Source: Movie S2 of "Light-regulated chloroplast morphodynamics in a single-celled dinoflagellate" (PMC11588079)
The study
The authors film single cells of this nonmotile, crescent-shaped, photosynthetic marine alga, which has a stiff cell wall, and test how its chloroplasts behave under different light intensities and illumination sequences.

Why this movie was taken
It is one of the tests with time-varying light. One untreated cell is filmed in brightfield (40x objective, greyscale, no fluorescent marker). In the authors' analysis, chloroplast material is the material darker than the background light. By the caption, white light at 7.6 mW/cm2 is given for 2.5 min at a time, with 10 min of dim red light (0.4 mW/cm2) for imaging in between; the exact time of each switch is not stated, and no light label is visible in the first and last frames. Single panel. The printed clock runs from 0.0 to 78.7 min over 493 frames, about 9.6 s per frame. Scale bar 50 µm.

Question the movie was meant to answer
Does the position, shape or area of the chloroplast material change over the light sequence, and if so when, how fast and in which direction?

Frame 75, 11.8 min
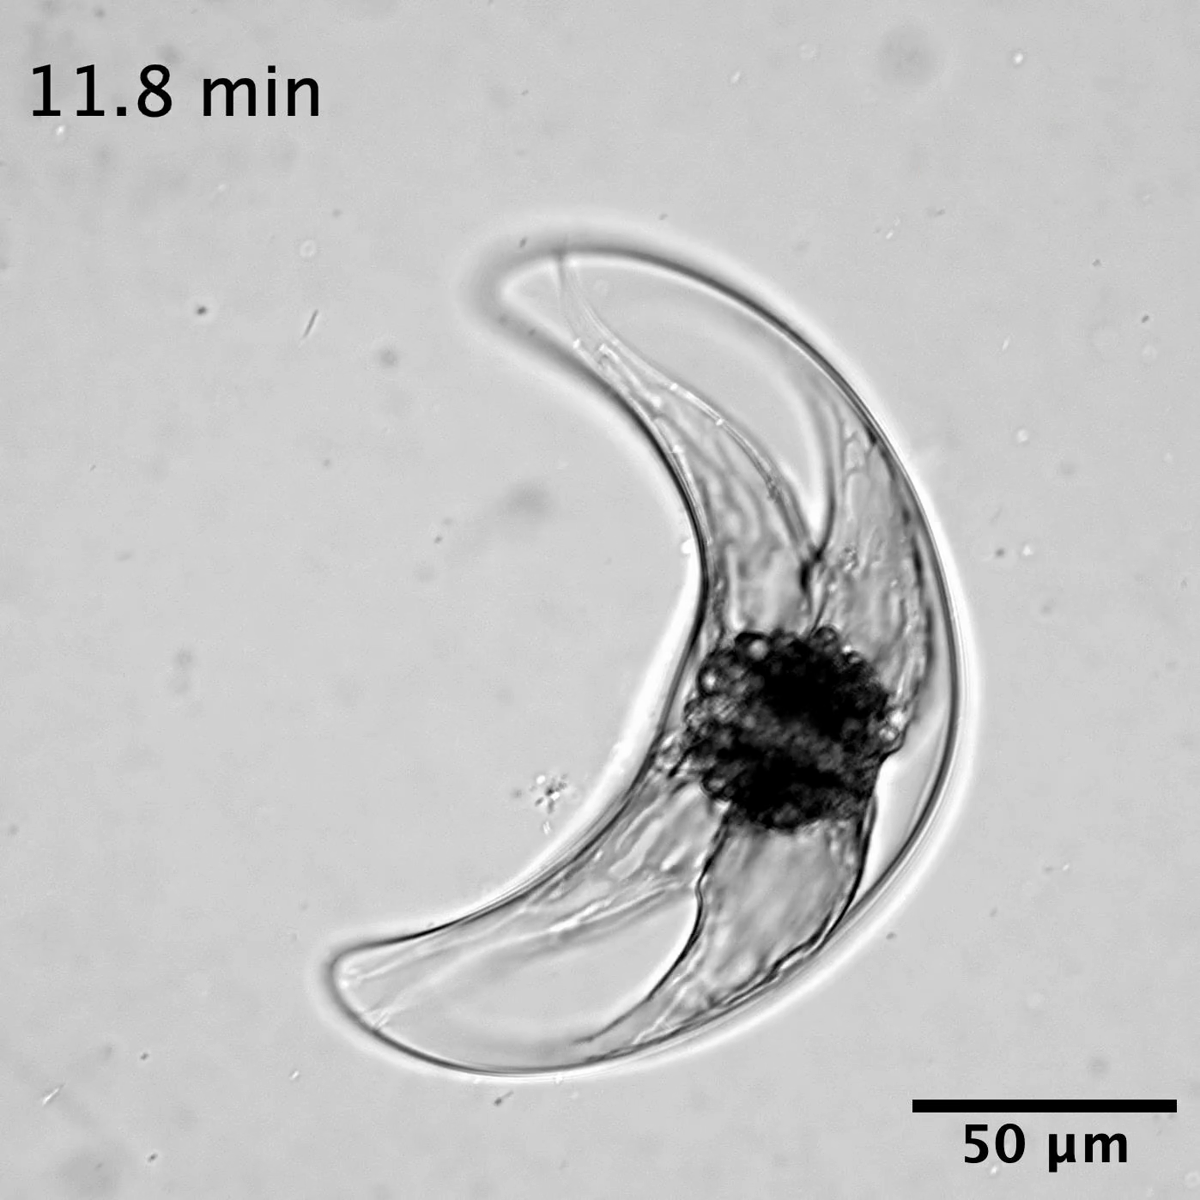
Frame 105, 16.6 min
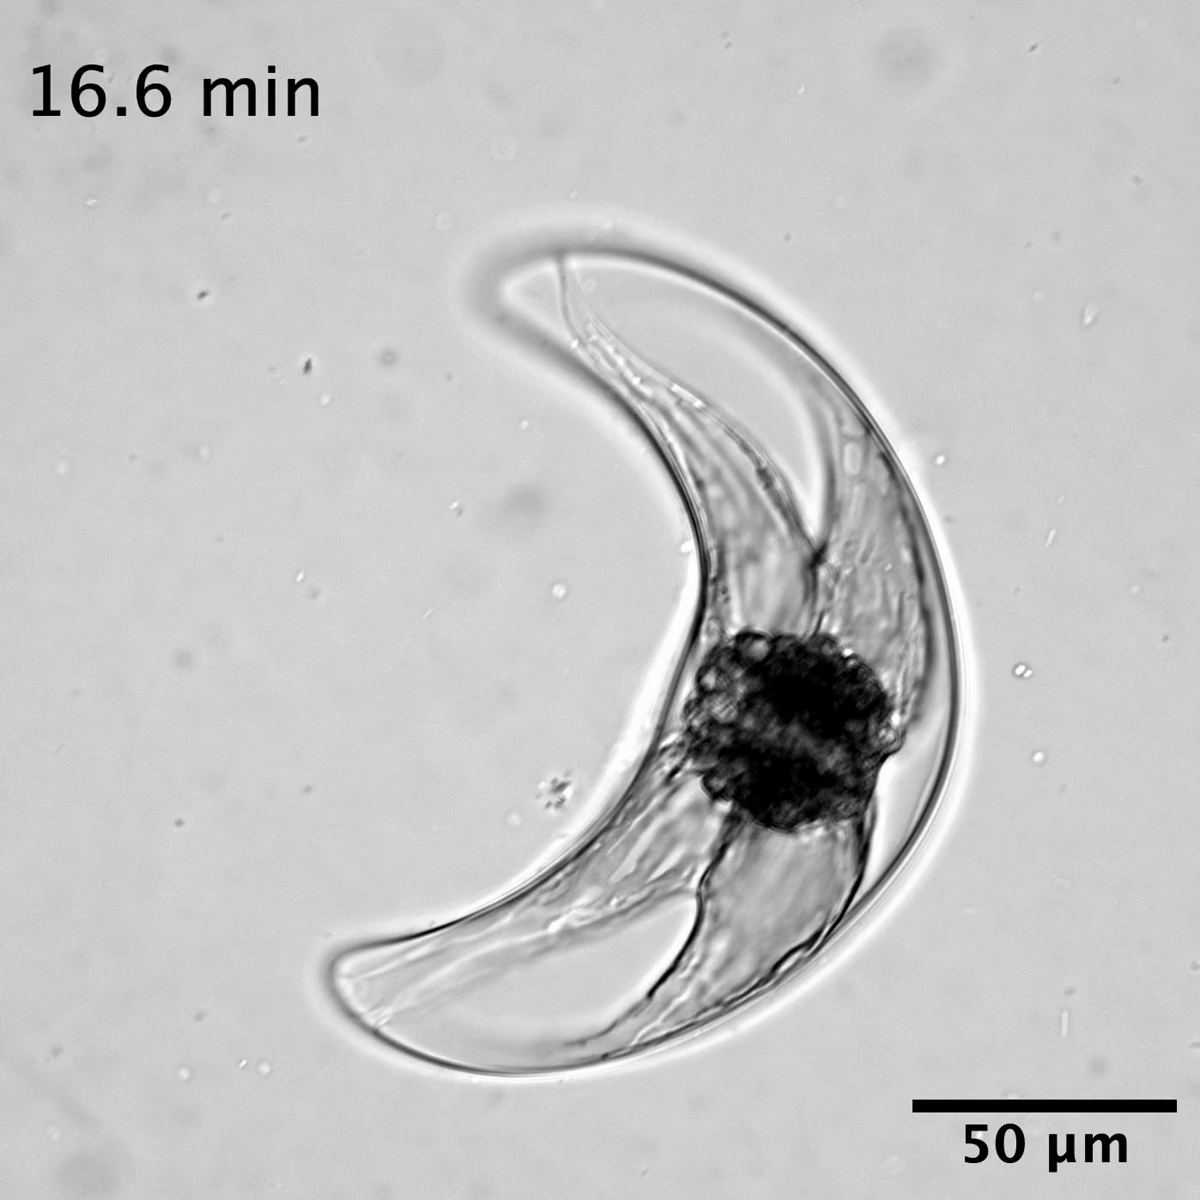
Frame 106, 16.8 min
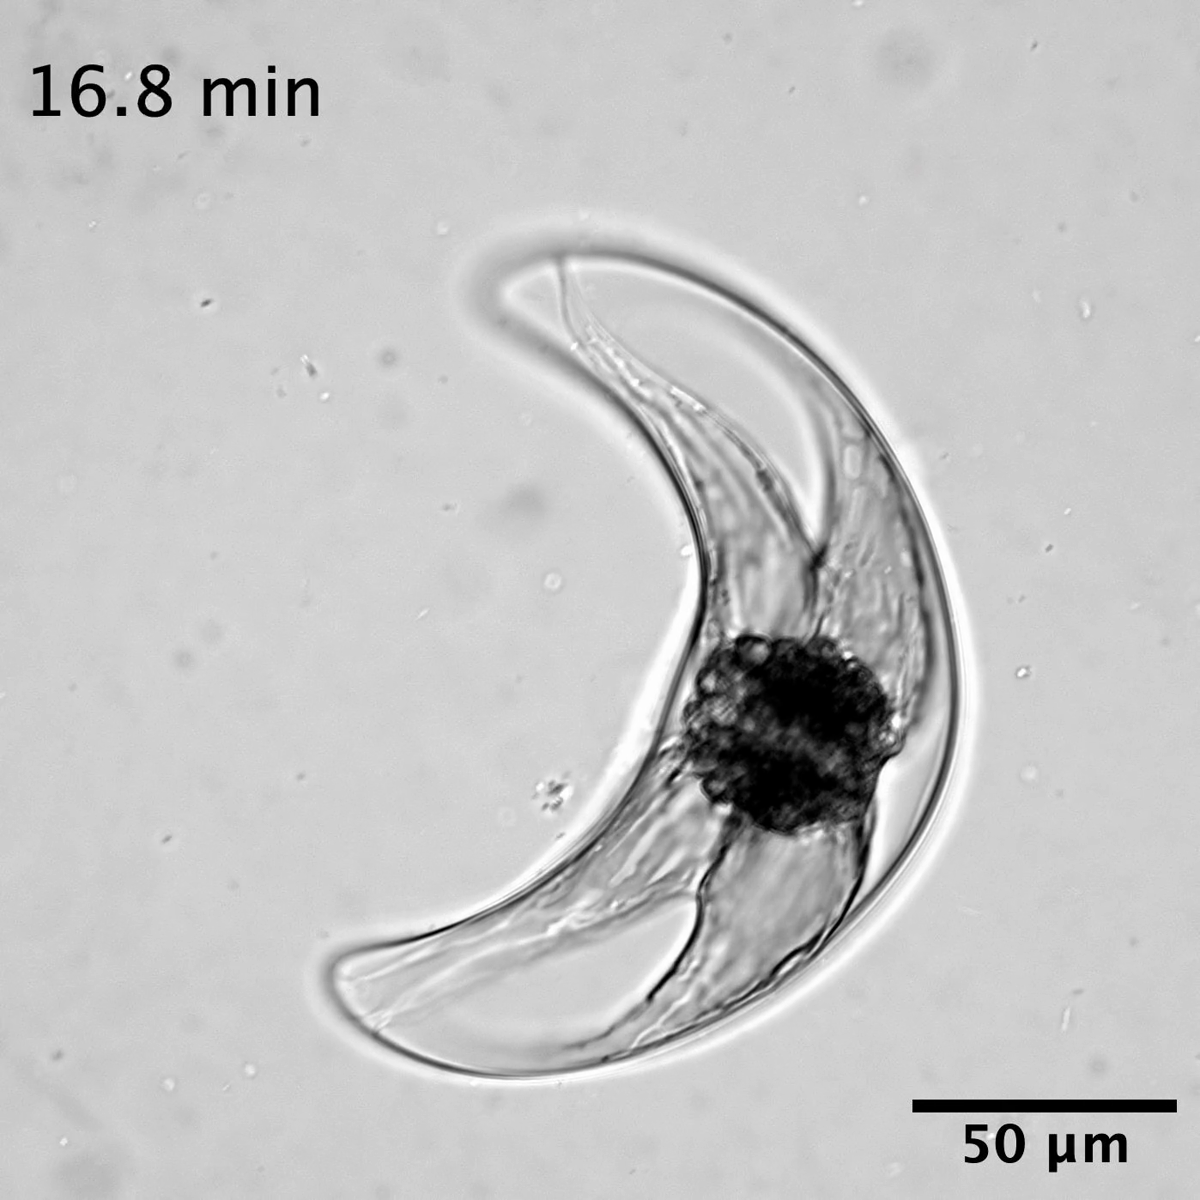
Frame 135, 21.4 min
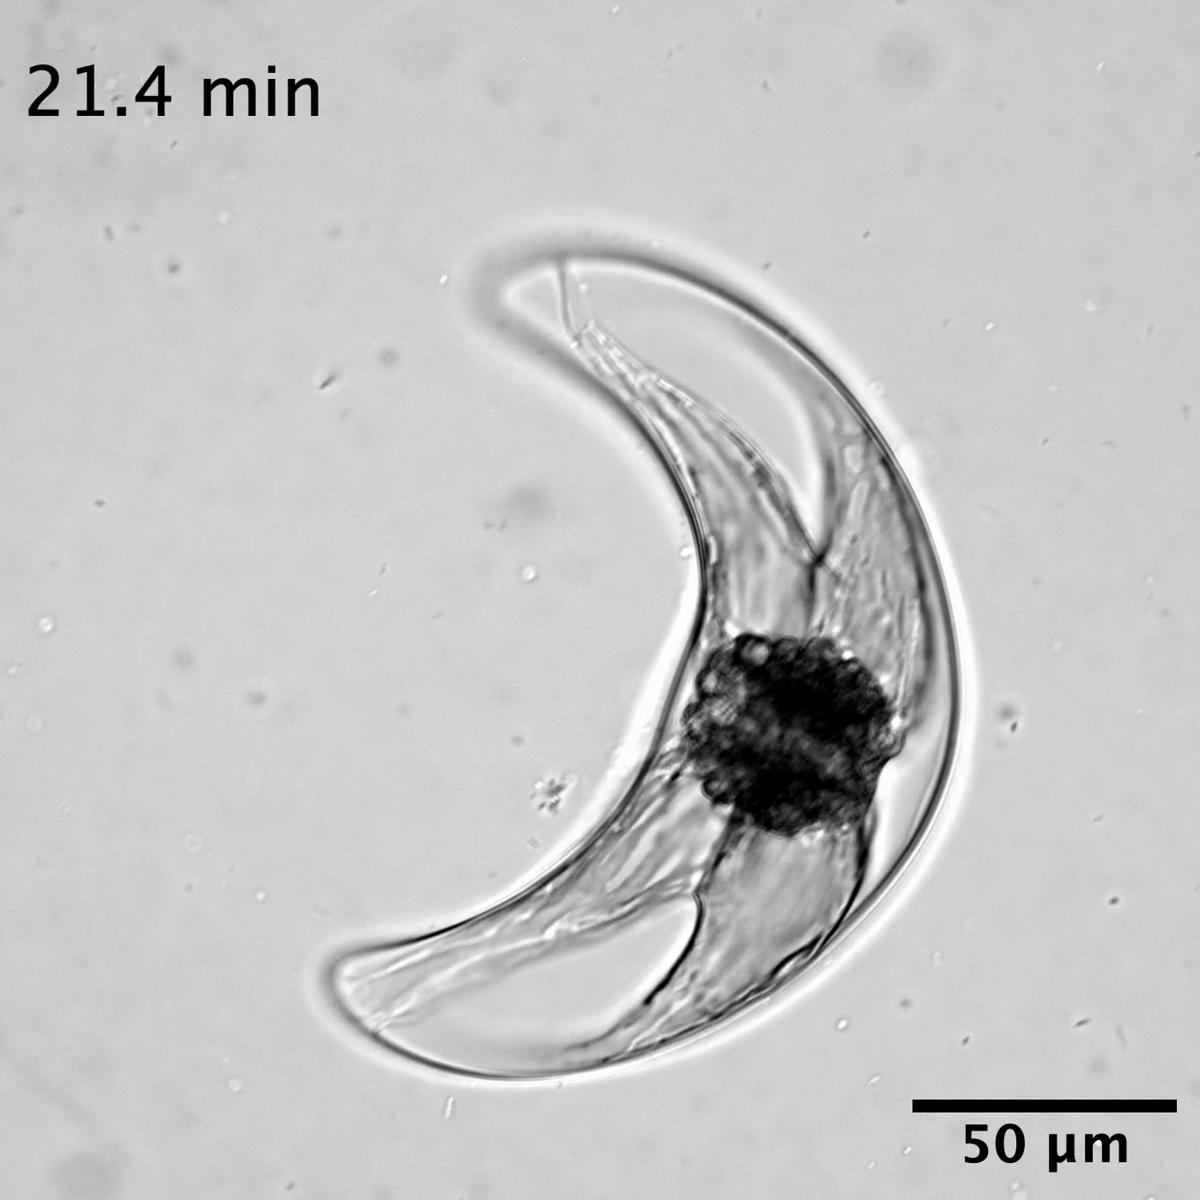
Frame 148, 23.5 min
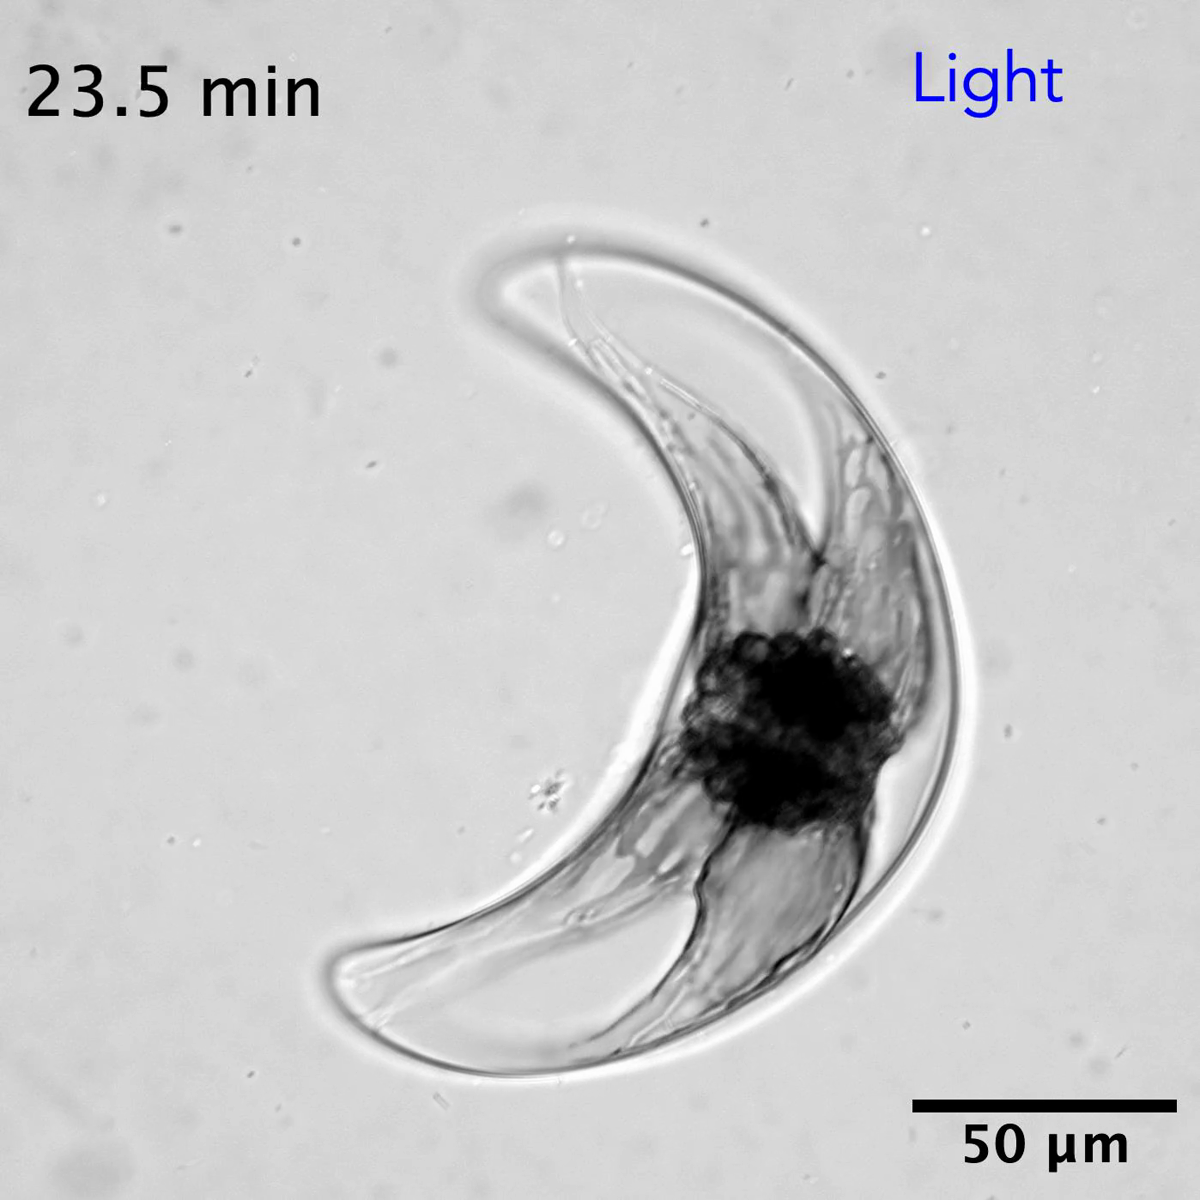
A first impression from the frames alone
Contraction starts after a lag but stops almost at once: the start and stop delays are not the same. By the notes, the arms stay still for about 30–50 s after white light comes on. When it goes off, the inward pull ends promptly, and the outer arms then stay nearly unchanged for about a minute before slow spreading. If the start lag were only a fixed signalling delay, contraction should run on for a similar time after light-off, and no such run-on was recorded. Inference: the lag may be a threshold or a build-up of signal or tension, while holding the contracted state without further pull may need a separate brake or a slowly decaying signal. Residual pull balanced by early relaxation could also give a plateau.

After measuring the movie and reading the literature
One cell's chloroplast pull starts slowly, stops fast
In one algal cell, in three light pulses out of three, the inward pull on the chloroplast strands took the equivalent of 43 to 53 seconds to develop after bright light came on, but ran on for only about 10 to 12 seconds after it went off, and no held pause followed.

What could not be tested comes first: no opened movie other than this one shows light going off while the network is still contracting, so the stop rests on one cell and three exposures; shutter times are not logged; and published curves from other cells partly disagree.

Pyrocystis lunula draws its chloroplast network towards the cell centre in strong light. The first reader proposed that the pull begins after 30-50 s, stops almost at once at light-off, and is then held for about a minute. I followed the arms' texture, not grey level, and subtracted movement of the wall.

The asymmetry was seen in three of three light periods. Speed ramped up: faint creep from the second lit frame, half speed after about 40-60 s, and late speed near 0.4 um per frame. Extrapolated back, the effective lags are 53, 43 and 52 s. After light-off the network moved a further 0.42-0.54 um, 10-12 s of full-speed travel, halted in the third red frame and reversed. Direct correlation across each switch agrees. So a short run-on exists, contrary to the reader's note.

No minute-long hold was found. Mean outward speed was highest soon after the stop, clearly so in exposures 1 and 3; in exposure 2 the ranges overlap, and one of four arm sectors barely recoils. The case for a brake therefore falls away, but stored tension is only inferred.

A fixed delay is not enough. The authors' model uses one signalling time for rise and fall; at published values it gives either the short run-on or something nearer the long lag, not both. A slowly developing, quickly fading drive is my best reading. A threshold, or a re-fitted viscoelastic model, remains possible; my own fits were poorly constrained.

Against: contrast and focus jump at each switch, the core itself appears to shift 0.12 um, and a test for hidden time gaps had no power. Erasing the asymmetry would need about 35 s of misassigned time. In Fig. S4B and S4D cells appear to contract for about half a minute to a minute after light-off, although 2-min curves (Fig. 1B/S4A) turn soon, as here (by eye). Movie S3 shows a start lag of about 39 s in a second cell (arithmetic); Movie S1 is noisy, with a slower onset at 41 mW/cm2.

The paper reports the start lag and slow expansion, not separate start and stop delays. In plants, avoidance is described as lingering 3-4 min after strong light. What is left as new is a stop delay measured in one cell. The decisive test is edge tracking in constant infrared with logged shutters and varied pulse length.

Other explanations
1. Threshold/Hill switch on one symmetric signal: also gives long lag, short run-on. Against: cells in Fig. S4D contract after nominal 0.5-min pulses (bars drawn nearer 0.9 min; other cells, 4.9 mW/cm2 in the table). Untested in this cell. 0.2.
2. Symmetric signal decay cut short by restoring force (authors' Kelvin-Voigt form, new parameters or nonlinear elasticity): recoil shortens run-on; three published parameter sets do not give both numbers, but a free re-fit is not excluded. 0.2.
3. Timing or optics artefact: switch known to about one frame, acquisition gaps unknown, focus and contrast jump; the low-then-high pair after each light-off and the core's 0.12 um jump show the effect exists. Erasing the asymmetry needs about 35 s of misassigned time. Speck test for gaps had no power. 0.12.
4. Active brake or held state: no held plateau seen in 3 of 3 exposures on the mean trace. 0.03.

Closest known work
Nearest opened: PMC11588079 (source). Same protocol; reports start lag and slow expansion. Left as new: the stop delay measured apart from the start lag, in one cell. 
PMC5014152 (passages read): Arabidopsis responses continue after a light pulse; it describes Higa and Wada 2015 (not opened), where chloroplasts stay out of a formerly strong-lit area for 3-4 min after the beam is off. Same: signal lifetime inferred from motion after light-off. Differs: minutes there, about 10-20 s here. 
PMC4853393 (keyword passages only, nothing relevant). Searches 34, 35, 36, 38 (open titles and abstracts only) gave no off-kinetics for Pyrocystis or dinoflagellates.

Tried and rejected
Raw frame differences (dominated by stage jitter and display jumps). Debris as registration mark (it moves). Free-speck drift for hidden time gaps (no power). Model fits: shared time constant worse; both poorly constrained, separate one unphysical. Core control: not still at the switch, +/-0.12 um. S1 tracking: noisy, slow onset at 41 mW/cm2 not explained. S6, S9 for the stop: viewed, not usable. First draft's general 'springs back fastest' narrowed: it fails in one sector and is not separated in exposure 2.

